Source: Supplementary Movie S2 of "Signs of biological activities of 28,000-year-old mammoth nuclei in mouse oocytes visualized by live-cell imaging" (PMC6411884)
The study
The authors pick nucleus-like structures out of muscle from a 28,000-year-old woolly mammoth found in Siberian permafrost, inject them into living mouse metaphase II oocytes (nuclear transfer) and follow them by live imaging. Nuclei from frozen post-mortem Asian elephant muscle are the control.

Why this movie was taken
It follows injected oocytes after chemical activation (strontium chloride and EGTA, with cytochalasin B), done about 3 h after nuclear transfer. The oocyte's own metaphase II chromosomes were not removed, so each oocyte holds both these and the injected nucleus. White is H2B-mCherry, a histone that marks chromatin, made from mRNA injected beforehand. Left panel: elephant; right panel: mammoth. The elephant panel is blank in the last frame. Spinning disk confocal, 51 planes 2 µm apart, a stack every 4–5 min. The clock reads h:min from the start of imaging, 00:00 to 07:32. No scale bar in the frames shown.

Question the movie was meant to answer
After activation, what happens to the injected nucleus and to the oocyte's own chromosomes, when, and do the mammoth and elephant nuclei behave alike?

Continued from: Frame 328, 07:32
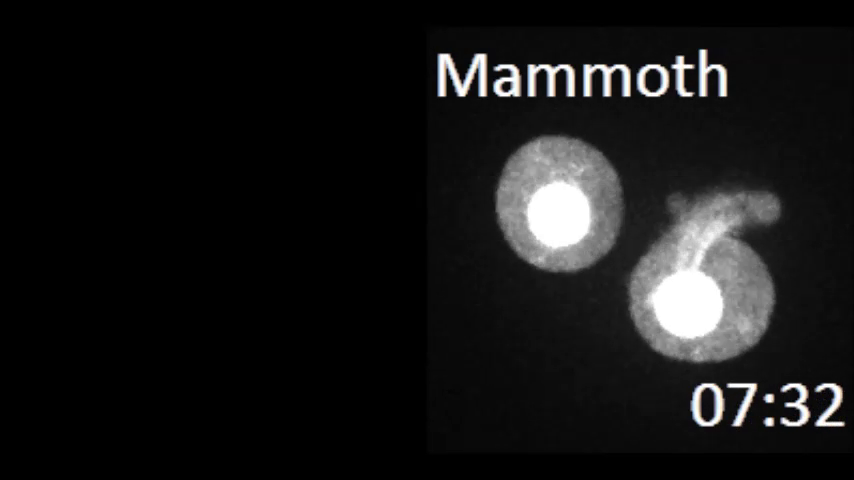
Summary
Each mouse egg carries its own metaphase II chromosomes and a nucleus from dead muscle in one cytoplasm. Activation normally lowers CDK1 activity and frees separase, so sister chromatids part and pronuclei form; these molecules are inferred here, because only H2B-mCherry is labelled. At 00:00 both eggs hold an unsplit chromosome plate, and both injected nuclei already carry egg-made histone. The egg's own chromosomes enter anaphase at about 02:55–03:25 in the elephant egg and 02:48–02:52 in the mammoth egg. The elephant egg's sets become spherical pronuclei from about 04:25, and the elephant nucleus buds, broadens and gains histone from 04:20. The mammoth egg's sets stay small and ragged at 05:00, then swell together by 05:20 and are pronuclei by 05:28. The mammoth nucleus buds from 05:48 and gains histone along its whole length from about 05:56, most on the side facing a pronucleus. By 07:32 the adjoining pronucleus covers or has absorbed one end of it. Neither injected nucleus visibly divides or becomes a round pronucleus.

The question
The movie answers this partly. It clearly shows the egg's own chromosomes dividing (02:52; elephant clock 03:35) and forming pronuclei (pronuclear remodelling begins in the elephant egg at 04:15; mature mammoth-egg pronuclei at 07:32). Both injected nuclei load histone and bud late, and both stay undivided. They differ in that the elephant nucleus loads more visibly and earlier, and the mammoth nucleus overlaps a pronucleus, which could be incorporation or depth overlap, whereas the elephant nucleus lies apart; injection site may explain this. Pronuclei form later in the mammoth egg, as the ragged sets at 05:00 show, but its interval is close to that of another mammoth-injected egg in the study. With one egg each, and the elephant record ending at 06:10, the movie cannot establish whether the species behave alike.

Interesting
1. Both injected nuclei bud around or soon after the time the egg's pronuclei form, despite the eggs' different timing. Interphase cytoplasm may remodel old chromatin, or weak envelopes may leak. The timing is fairly certain, the cause is not. Budding is not inevitable: in two other mammoth-injected eggs of this study the injected nucleus stays smooth for hours beside mature pronuclei, so the nucleus's own condition probably matters. Test with lamin, nuclear-import and DNA labels, and by holding eggs in metaphase.

2. The mammoth egg's chromatin waits about 2 h 30 min between anaphase and pronuclear swelling, against roughly an hour in the elephant egg. Three other mammoth-injected eggs take about 1 h 45 min to 2 h 30 min, so the elephant egg may be the fast one. MAPK activity, which outlasts CDK1 activity and falls around pronuclear formation (PMC4058113), could set this wait, or CDK1 activity may recover. The difference between these two eggs is clear, its link to species is weak. Test with CDK1 and MAPK reporters, and many sham-, elephant- and mammoth-injected eggs.

3. Neither injected nucleus resolves into chromosomes during nearly three hours before anaphase, although fresh somatic nuclei usually condense in such cytoplasm. Damaged or crosslinked chromatin, or a persistent envelope, could block condensation. I am confident of the absence at this resolution, not of the cause. Test with fresh elephant nuclei, condensin and lamin imaging, and DNA-break assays.

